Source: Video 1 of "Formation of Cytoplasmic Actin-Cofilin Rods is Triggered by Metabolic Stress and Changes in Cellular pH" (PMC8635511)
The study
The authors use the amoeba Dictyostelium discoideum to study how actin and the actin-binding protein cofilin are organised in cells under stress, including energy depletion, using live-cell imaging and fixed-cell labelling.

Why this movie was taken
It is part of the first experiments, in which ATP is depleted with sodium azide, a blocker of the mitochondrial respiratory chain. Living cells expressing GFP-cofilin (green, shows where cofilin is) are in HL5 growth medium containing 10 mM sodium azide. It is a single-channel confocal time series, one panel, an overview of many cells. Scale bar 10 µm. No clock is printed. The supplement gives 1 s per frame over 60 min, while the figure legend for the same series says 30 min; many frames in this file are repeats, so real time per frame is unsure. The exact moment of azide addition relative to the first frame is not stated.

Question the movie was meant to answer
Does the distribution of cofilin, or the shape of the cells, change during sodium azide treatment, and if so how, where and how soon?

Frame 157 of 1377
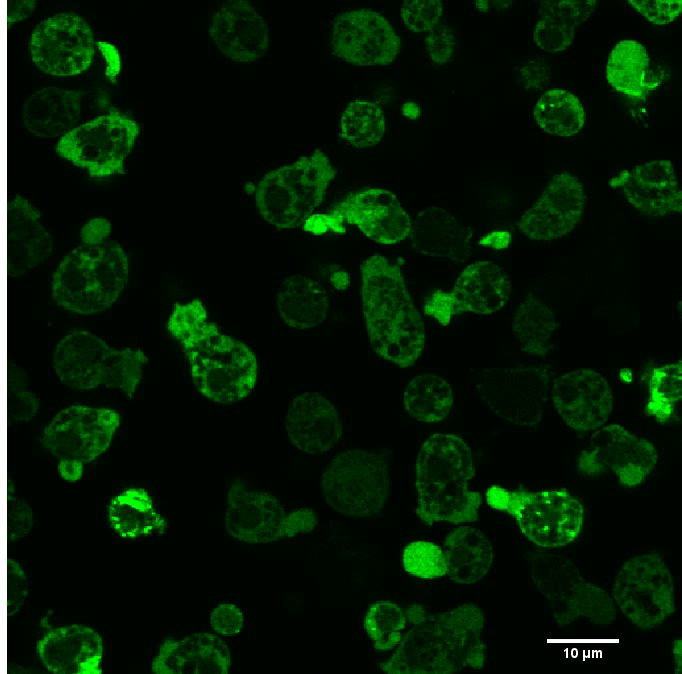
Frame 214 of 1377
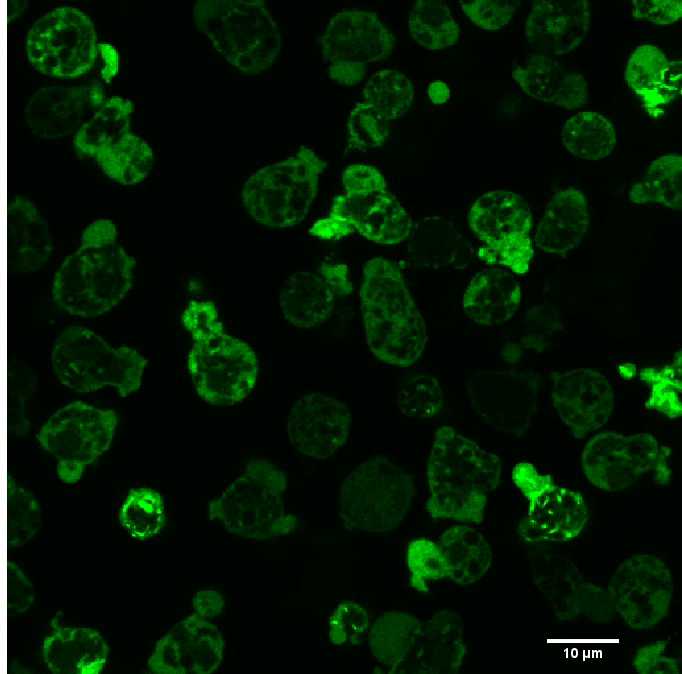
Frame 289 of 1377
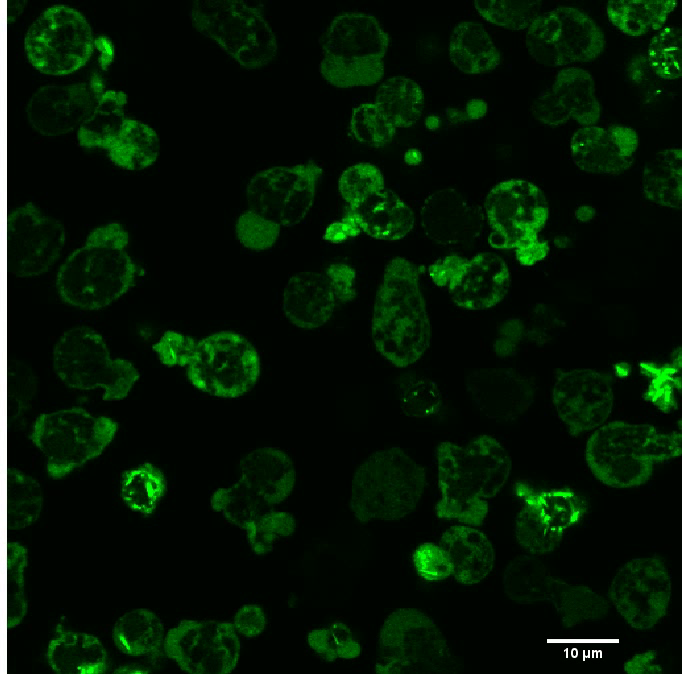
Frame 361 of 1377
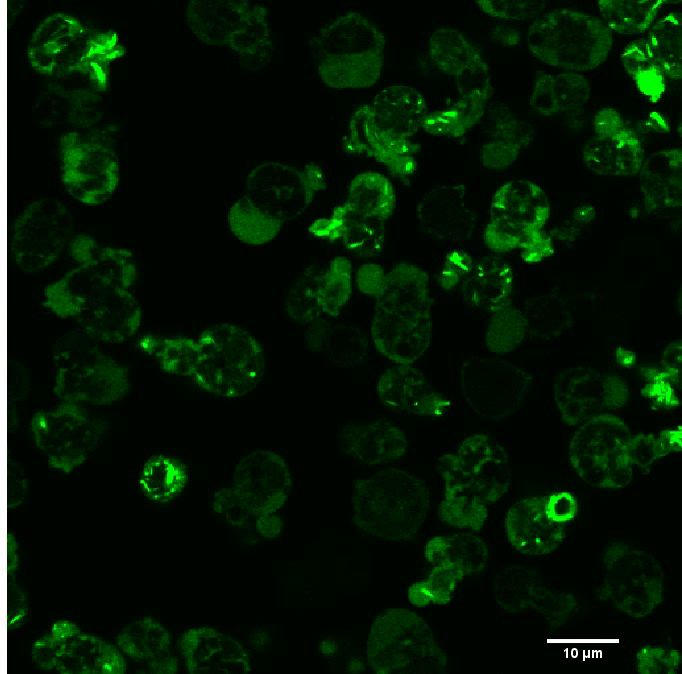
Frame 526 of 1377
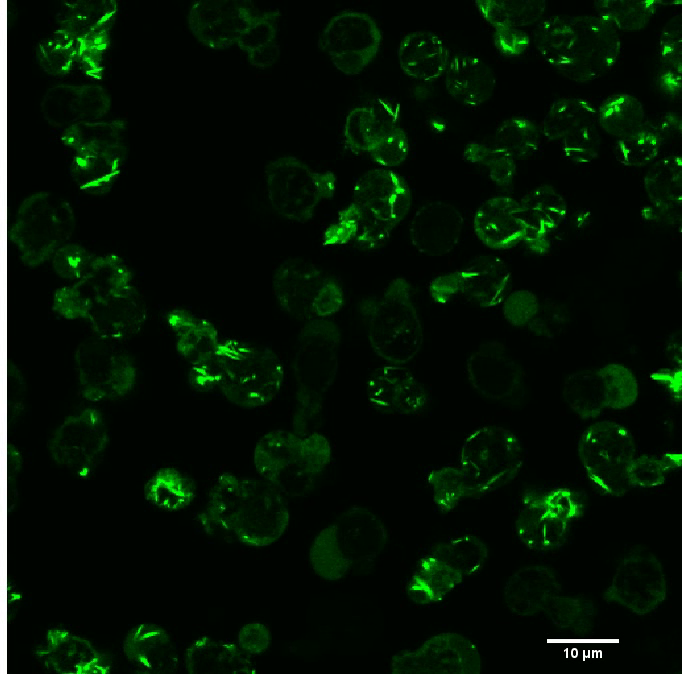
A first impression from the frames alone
Within one cell, the old knob gains bright cofilin spots while the cofilin-filled smooth bud stays rod-free. The bud is absent at frame 236, present at frame 275 and large and evenly filled at frames 354-432. It shows no rod in any of these frames. The ragged knob, already there by frame 157, contains bright compact spots by frames 354-393. Both belong to one cell, so overall expression does not easily explain the difference. New blebs start with little filamentous actin (known from other work). I infer that local filaments or nucleation sites, rather than cofilin abundance, set where rods start. Other buds later gained rods, so the restriction can be temporary.

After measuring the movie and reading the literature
One cell's smooth bud lags its ragged knob
In one energy-starved amoeba, bright cofilin spots appear in an old ragged knob while a new, equally cofilin-filled smooth bud stays clear, but all six other smooth buds examined did form rods and most other knobs did not form them first, so this is a single-cell difference in timing rather than a rule.

The deciding tests for the first reader's mechanism, an actin probe, an energy or pH sensor and z-stacks, cannot be run on this movie, and the tests that can be run go against a general rule.

What is seen is sound for one cell. Under azide, a smooth bud appears at about frame 244 and grows while the body interior dims. It stays even through 30 time points to frame 505, with no pixel above twice its median. The ragged knob on the same cell, present by frame 112, has sustained bright spots from about 355, at 2.5 to 4.9 times its median. The bud's diffuse signal is then no lower than the knob's (80 against 65). Both are read in the same frame, so bleaching, display scaling or whole-cell expression cannot explain the contrast. The same measure reads 3 to 7 in other buds carrying rods. Rods outside the plane remain possible. The focal bud leaves focus after 505, so its fate is unknown.

It is not a general property of buds or knobs. Six of six other smooth buds gained rods, and in three of the six the bud was the first place where a rod was seen. Of seven other ragged knobs, one was clearly first; in two the body was first, two showed no clear rod by frame 511, and two were unclear. Between buds, more cofilin went with earlier rods: Spearman -0.89 for the six observed buds. With the focal bud, whose onset was not seen, it is -0.86 to -0.71 depending on its assumed onset, and p rises to 0.07 in the last case. These buds were picked and timed by eye, and brightness aids detection.

The best reading is that rod onset involves a variable wait, shorter where cofilin is higher. The focal bud, followed for about 260 frames, lies inside the roughly 65 to 370 frame delays of the others, so it may merely have been slow. Within this one cell, diffuse cofilin alone did not decide which part went first. Whether seeds or filaments in the knob did is untested. The paper's stained cells show actin-rich lobes, but most rods lie elsewhere.

The paper does not compare these regions, though its Figure 1A happens to show the spotted knob at 10 minutes; Figure 2 shows only mature rods and recovery. Seeding by Dictyostelium rods and dependence on cofilin expression in neurons are already known. What is left is a modest set of onset times in buds and one well-documented cell.

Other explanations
1. Seeds or filaments in the old knob give it a head start (about 25%). For: focal cell; Figure 1B,C shows phalloidin- or actin-rich lobes on azide-treated cells. Against: 1 of 7 other knobs clearly first; in Figure 1C the brightest actin lobes are mostly without rods.
2. Chance: the bud is just young (about 45%, overlaps the best reading). For: other buds took roughly 65-370 frames from appearance to first rod; this one was followed for about 260. Against: nothing decisive.
3. Rods in the bud outside the optical section (about 20%). For: single plane, bud about 5 um wide. Against: none in 30 time points with changing section size; other buds' rods are seen easily.
4. Local ATP, pH or monomer difference (about 15%). For: the paper argues local acidification can trigger rods. Against: small solutes should mix through an open neck (inference); no sensor, neck unknown.
5. Bud is an overlapping cell or fragment (about 7%). Against: grows from the body as the body dims.
6. Knob spots are dense folds rather than rods (about 15%). Against: 3-5x local median for over 200 frames, elongated by about 700 and in the published 10 min panel.
Rivals overlap, so figures do not sum to 100.

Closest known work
Nearest opened: PMC8635511, the source; same cell visible in Figure 1A, onset by region not compared.
PMC5225641 (passages opened): Dictyostelium nuclear rods; isolated rods seed actin filaments and cofilin-induced nucleation is discussed. Same idea of seeding; different compartment, no buds.
PMC3877059 (passages opened): in neurons, wild-type cofilin overexpression gives rods in proportion to expression. Same dependence on abundance as seen between buds; different cells.
PMC5800805 (passages opened): Dictyostelium blebs; nucleators not enriched where blebs start, actin polymerises behind them after formation. No rods.
PMC6191105 and PMC3997518 (abstracts only): neurite rods after energy depletion.
Jungbluth et al. 1994 (cited in the source, not opened): DNP compartmentalises Dictyostelium actin; probably the nearest precedent for actin-rich lobes.
Left as new: only the onset times in smooth buds (6 buds plus one censored) and one knob-before-bud cell.

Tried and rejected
Smooth buds resist rods: rejected, 6 of 6 others gained them, 3 of 6 first in their cell. Ragged knobs go first: rejected as a rule, clear in 1 of 7 others, body first in 2, no clear knob rod to 511 in 2, unclear in 2 (very bright knobs can hide small rods). Cofilin level irrelevant: contradicted by the bud correlation, which loses significance (p=0.07) if the focal bud is put last. High body values in C at 439-469 (167, 196) would count against bud-first there, but the enlarged view shows no rod in that body, and the box includes the cell below. Following the focal bud to its first rod: failed, focus lost. Real time per frame: not settled; Figure 1A panels look like frames near 250 (5 min) and 520 (10 min), by eye.

